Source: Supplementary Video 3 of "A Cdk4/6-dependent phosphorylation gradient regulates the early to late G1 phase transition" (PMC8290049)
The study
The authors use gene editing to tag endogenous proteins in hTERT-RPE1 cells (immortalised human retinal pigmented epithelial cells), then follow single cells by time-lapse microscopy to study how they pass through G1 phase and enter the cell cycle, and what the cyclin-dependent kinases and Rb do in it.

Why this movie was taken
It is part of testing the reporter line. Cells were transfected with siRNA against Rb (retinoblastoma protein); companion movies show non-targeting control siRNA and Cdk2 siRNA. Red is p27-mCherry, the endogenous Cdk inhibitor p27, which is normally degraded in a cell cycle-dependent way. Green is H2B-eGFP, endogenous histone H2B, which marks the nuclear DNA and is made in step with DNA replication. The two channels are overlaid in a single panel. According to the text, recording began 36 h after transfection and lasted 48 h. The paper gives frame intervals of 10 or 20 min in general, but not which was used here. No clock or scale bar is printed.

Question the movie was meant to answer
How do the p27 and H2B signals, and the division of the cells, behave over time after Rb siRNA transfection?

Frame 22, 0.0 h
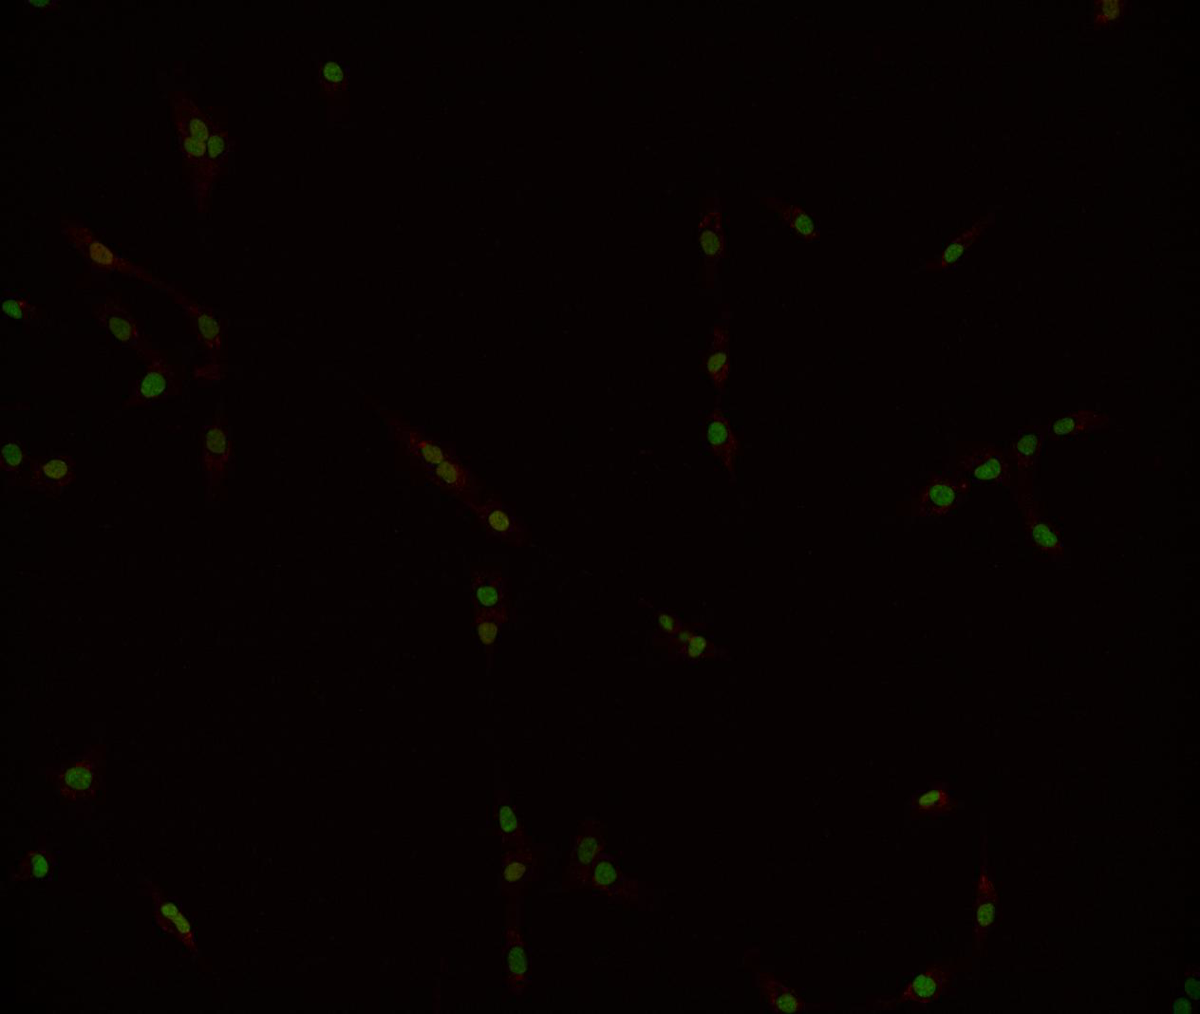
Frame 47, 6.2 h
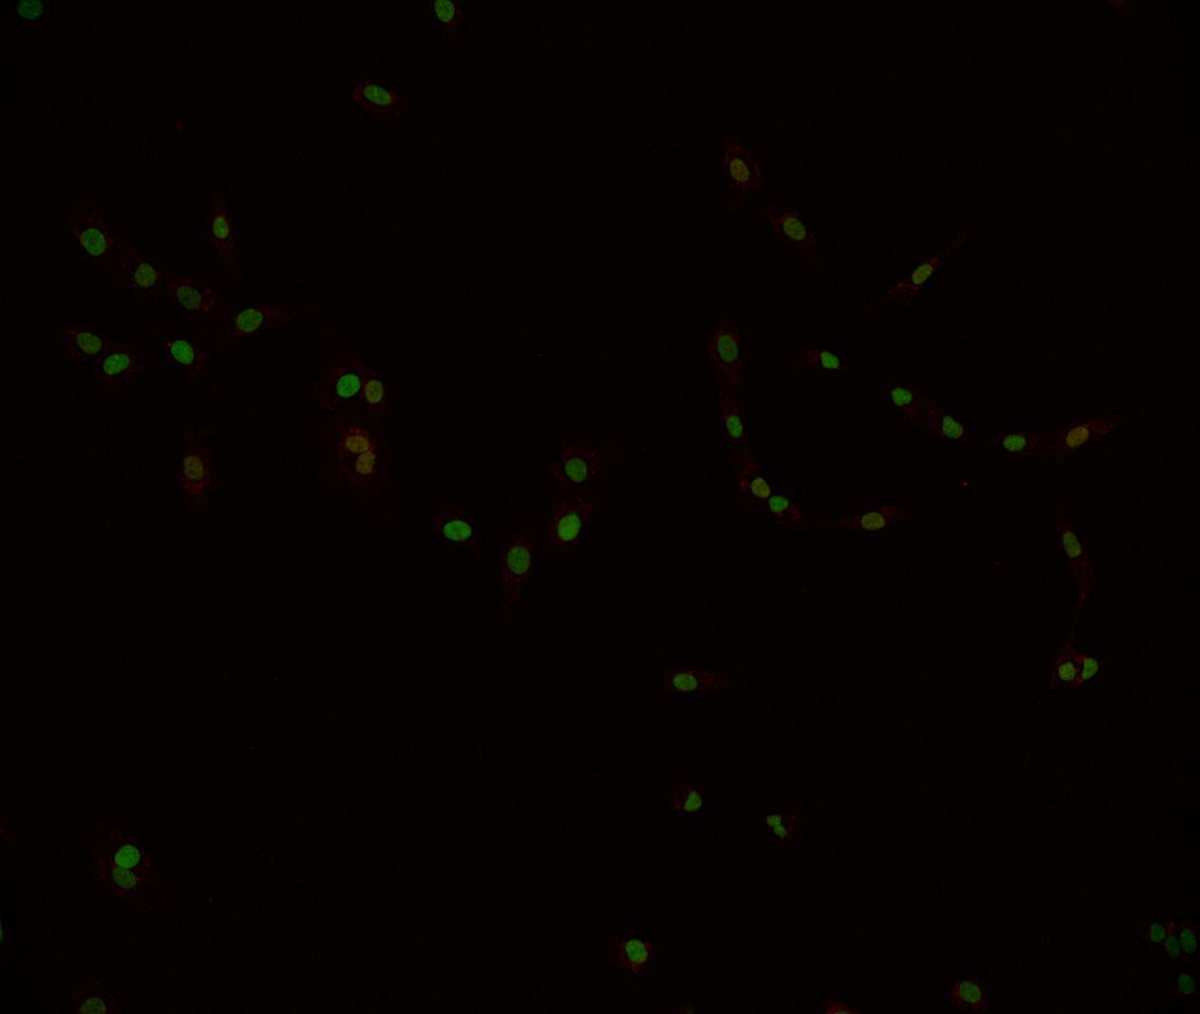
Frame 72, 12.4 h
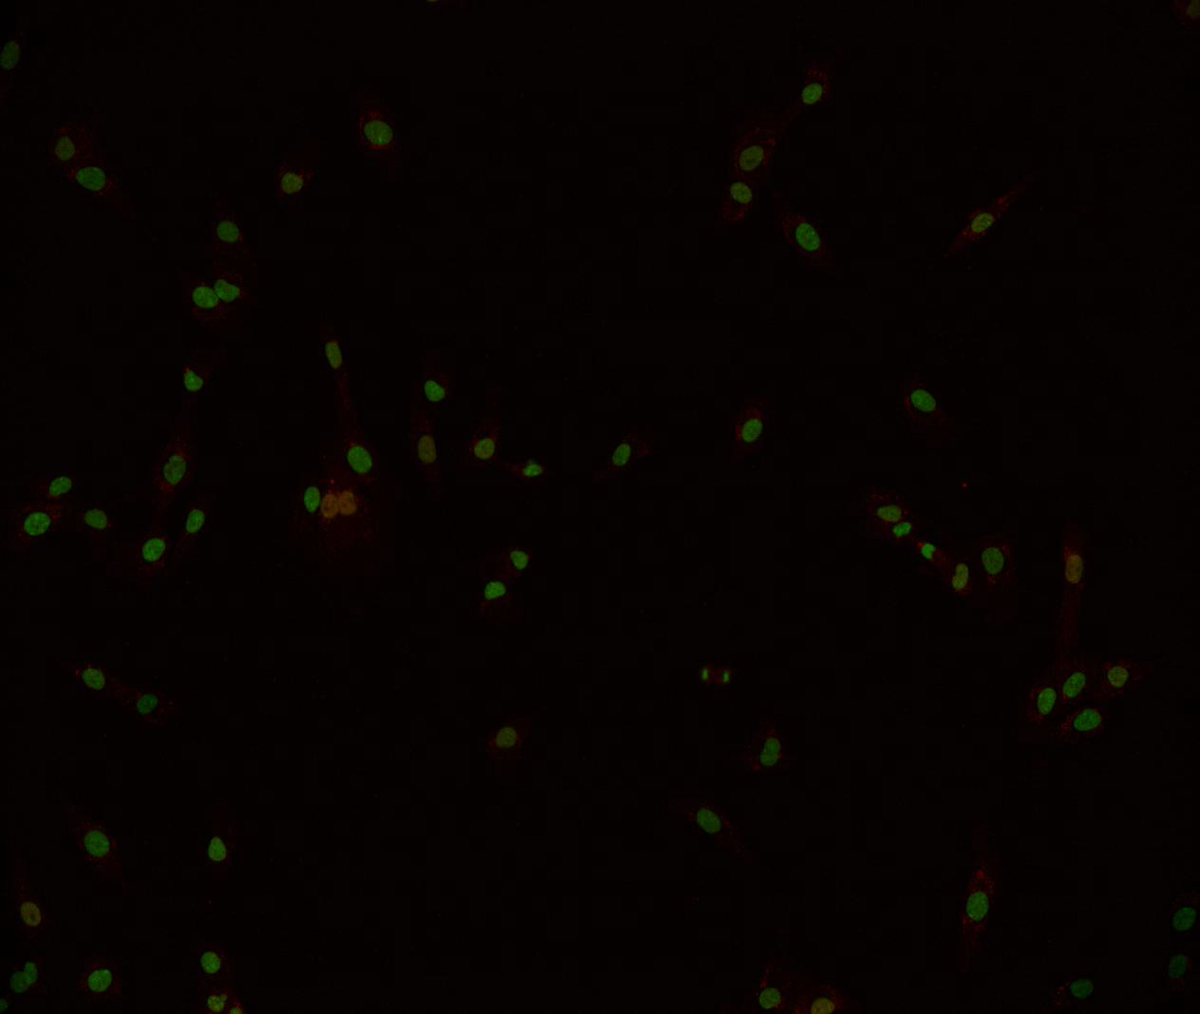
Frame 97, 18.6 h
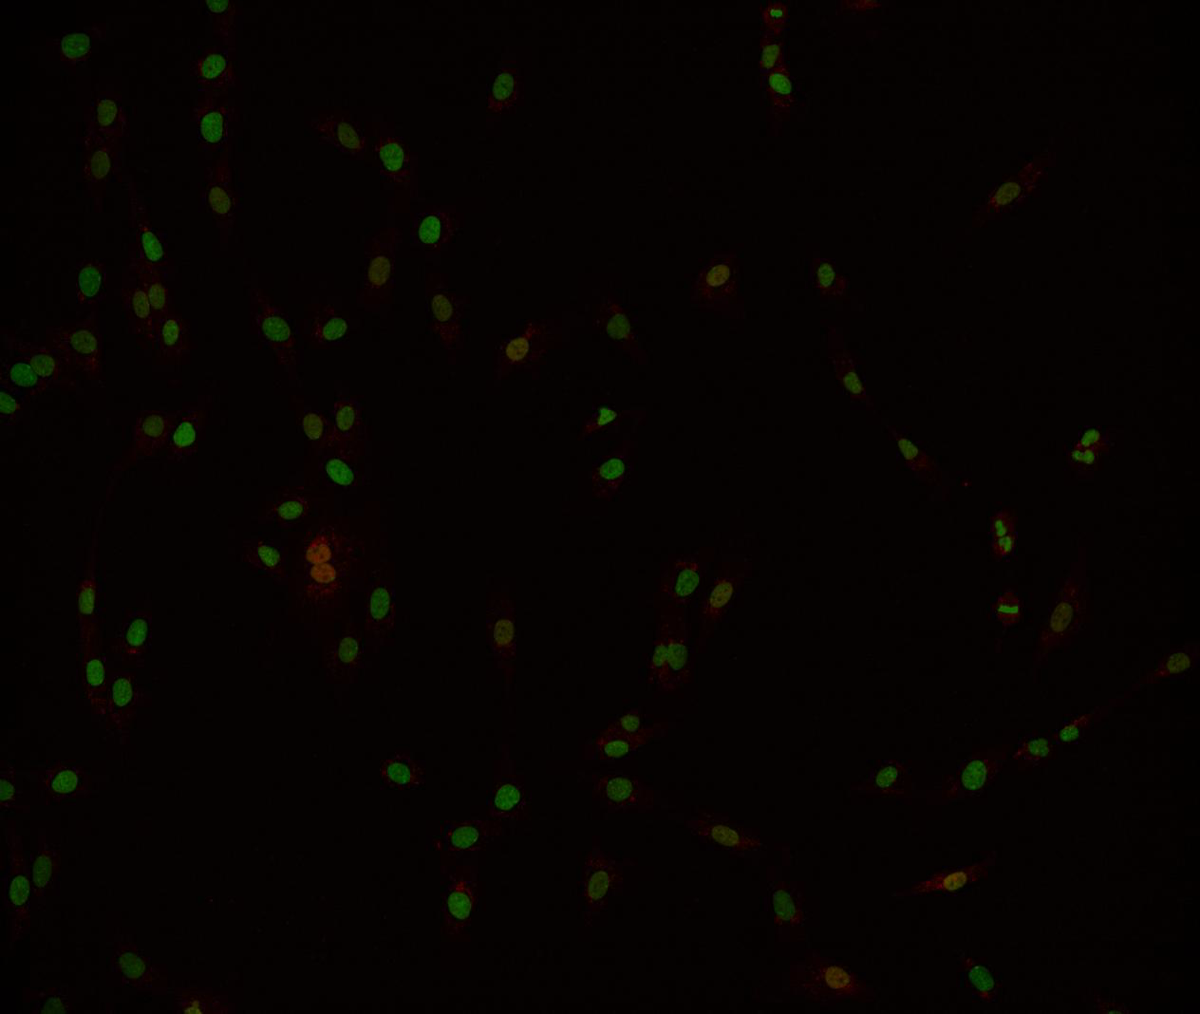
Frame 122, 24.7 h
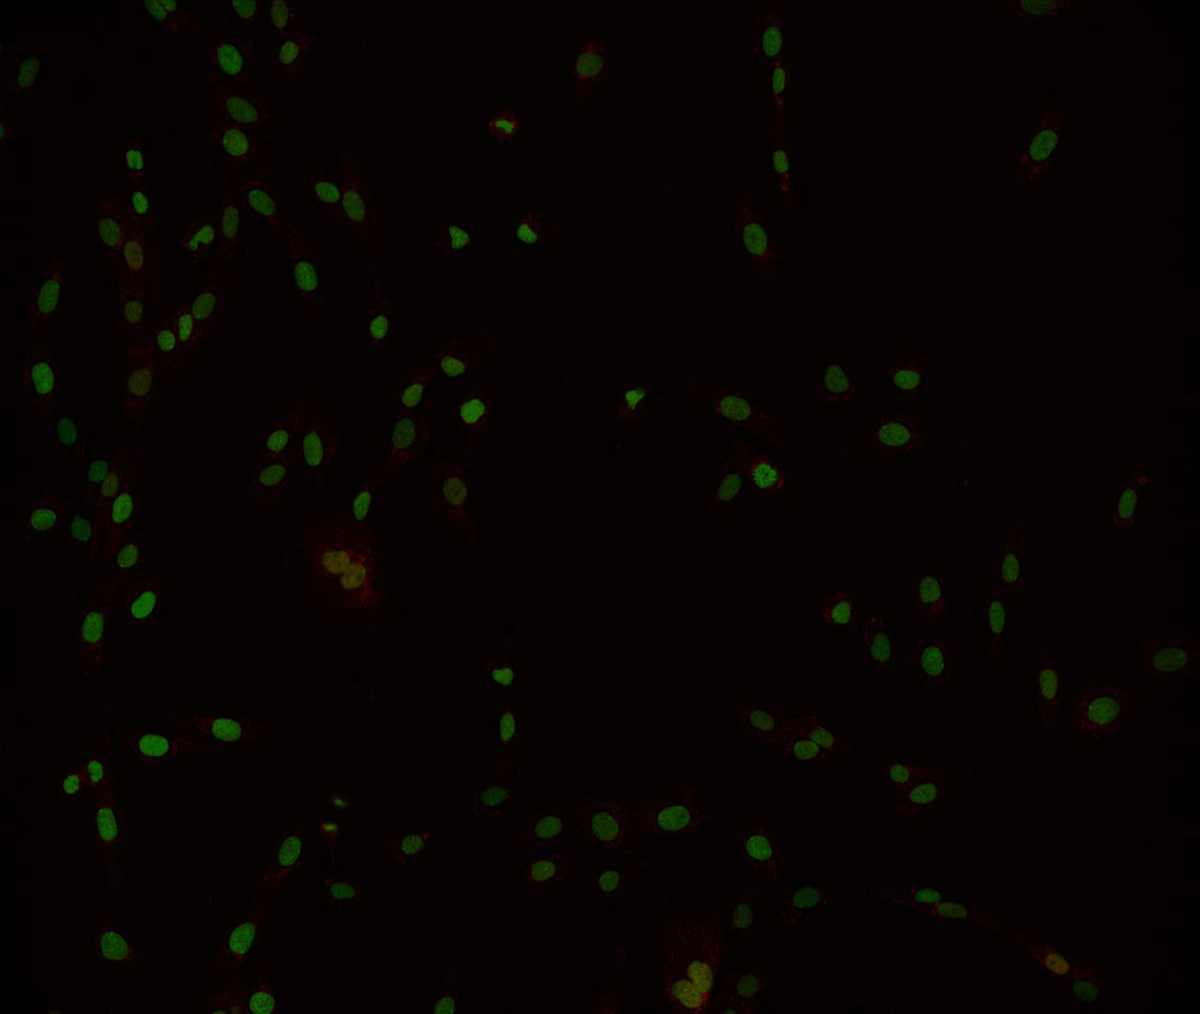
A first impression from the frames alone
A binucleate cell leaves a very long p27-high G1, copies both nuclei together and divides into two mononucleate cells. Seen: the paired nuclei gain p27 until about 22 h, lose it together, and roughly double summed H2B. They condense together near 30.7 h, form one plate, and give two large single nuclei by 31.9 h, each with about half the summed H2B. Established: tetraploid RPE1 cells often arrest in G1 through p53-p21 and Hippo signalling, though the arrest is not absolute. Inference: Rb depletion may have let this cell pass. One cell and no scored binucleate controls, so the cause is open.

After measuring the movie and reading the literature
Two-nucleus cell delays, copies DNA, then divides
One of three long-followed two-nucleus human cells in this movie waited about twice a normal cell cycle with a high level of the brake protein p27, then copied the DNA of both nuclei together and divided into two cells with one large nucleus each, only one of which began copying DNA again before filming ended.

One of three long-followed binucleate cells in the siRb movie re-entered the cycle; two did not. Rb, p21 and centrosomes were not imaged and the control gave one pair, so no cause can be tested. The event itself is real.

The cell already has two touching nuclei in frame 1 and keeps them side by side for 145 frames. Both condense in frame 146, share one plate in 147, separate in a bipolar anaphase in 148 and give two cells with one large nucleus each by 150. One plate and two products argue strongly against two neighbouring cells.

Mean p27 climbs from 24 to 62 and begins to fall near frame 112, when H2B starts to rise. Summed H2B goes from 22.2k to 49.3k (2.2-fold), and each daughter carries about 25k. Two diploid G1 nuclei copied together is the simplest reading, inferred from H2B alone.

H2B stayed flat for at least 111 frames, against a median of 23 frames from birth to a 20% rise in rough automatic tracks and about 54 frames between divisions. Yet 19 of 92 long control tracks were also flat for at least 100 frames, so a long wait is not special to binucleate cells. Hours are uncertain: a 21 h cycle (Fig S1F) would favour about 20 min per frame.

The daughters differ. Both regain p27; A then loses it and replicates (25k to 40k), while B stays p27-high and unreplicated to frame 212.

The suggested role of Rb depletion is not supported. The paper reports that Rb siRNA lowers p27 and brings S phase forward. This cell did the opposite: with itself excluded, the other nuclei's 99th percentile of p27 was 45.1. Of the two siRb pairs that did not re-enter, one holds about 57k H2B with rising p27 and one came into view late, with a small extra body beside a nucleus. The control pair stayed p27-high for 55 frames. Two siCdk2 pairs, found by script only, showed no H2B rise.

The source passages and supplement read describe no binucleate cell. The kind of event is known: most live binucleate keratinocytes and mouse fibroblasts enter mitosis (PMC3208627), and RPE1 arrest after cytokinesis failure is leaky (PMC5391719). What remains is a p27 trace and unequal daughter fates in one lineage: a modest new case of a known kind.

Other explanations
1. Two apposed cells dividing in step. For: no membrane marker. Against: one plate and two products, not four. Under 2%.

2. Rb loss let the cell pass a tetraploid block. For: siRb dish; the one control pair did not pass. Against: very high p27, very long wait, and 2 of 3 siRb pairs not passing. About 15%.

3. siRNA escape or dilution, so an ordinary tetraploid. For: p27 and timing opposite to the siRb average. Against: Rb not measured. About 35%.

4. Delay from transfection stress, DNA damage or mitotic stress. For: PMC554097 attributes arrest of binucleate fibroblasts to treatment side effects. Against: no damage marker. About 25%.

5. Ordinary variation in G1 unrelated to ploidy. For: 19 of 92 long control tracks are flat for at least 100 frames. Against: those tracks were not checked by eye and may include arrested or crowded cells. About 15%. The remainder is unassigned.

6. H2B doubling from focus or bleaching. Against: timed with the p27 fall and halved at division. Under 3%.

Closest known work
Nearest: PMC3208627 (passages read). Live imaging shows most binucleate N/TERT-1 keratinocytes (92%) and p53+/+ MEFs (88%) enter mitosis, with bipolar division of tetraploid p53+/+ MEFs. Same: live binucleate cells dividing into two. Differs: other cell types, drug-induced, no p27, no Rb siRNA.

PMC5391719 (passages read): FUCCI RPE1 cells arrest at 4N after cytokinesis failure, a few reaching 8N, more with cyclin D1. Same: leaky arrest in RPE1. Differs: flow cytometry, not single-cell film.

PMC554097 (passages read): most blebbistatin-made binucleate human fibroblasts enter S phase. Differs: fixed BrdU assay. It cites Uetake & Sluder 2004, which I did not open.

PMC7250578 (passages read): newly tetraploid p53-null RPE1, about 20-30% bipolar anaphases; states that p53-positive RPE1 arrest in G1. Differs: p53-null.

PMC11417406 (passages read): Rb-family-null, p53-null ARPE-19 can be tetraploid. Differs: stable triple loss.

Left as new: an endogenous p27 trace through one such delay, and unequal p27 and S-phase timing in its two daughters.

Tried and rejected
The first segmentation printed nothing and was replaced. A first division detector found no intervals and only 4 S-phase onsets in the siRb movie and was replaced by a check. The siCdk2 segmentation did not finish in a check and was completed in a check. The 99th percentile of p27 in a check included the cell itself and was recomputed in a check. A comparison of re-entry rates was dropped for lack of pairs. The siRb result of 0 of 50 long flat tracks was not used, because the same test missed the known cell.

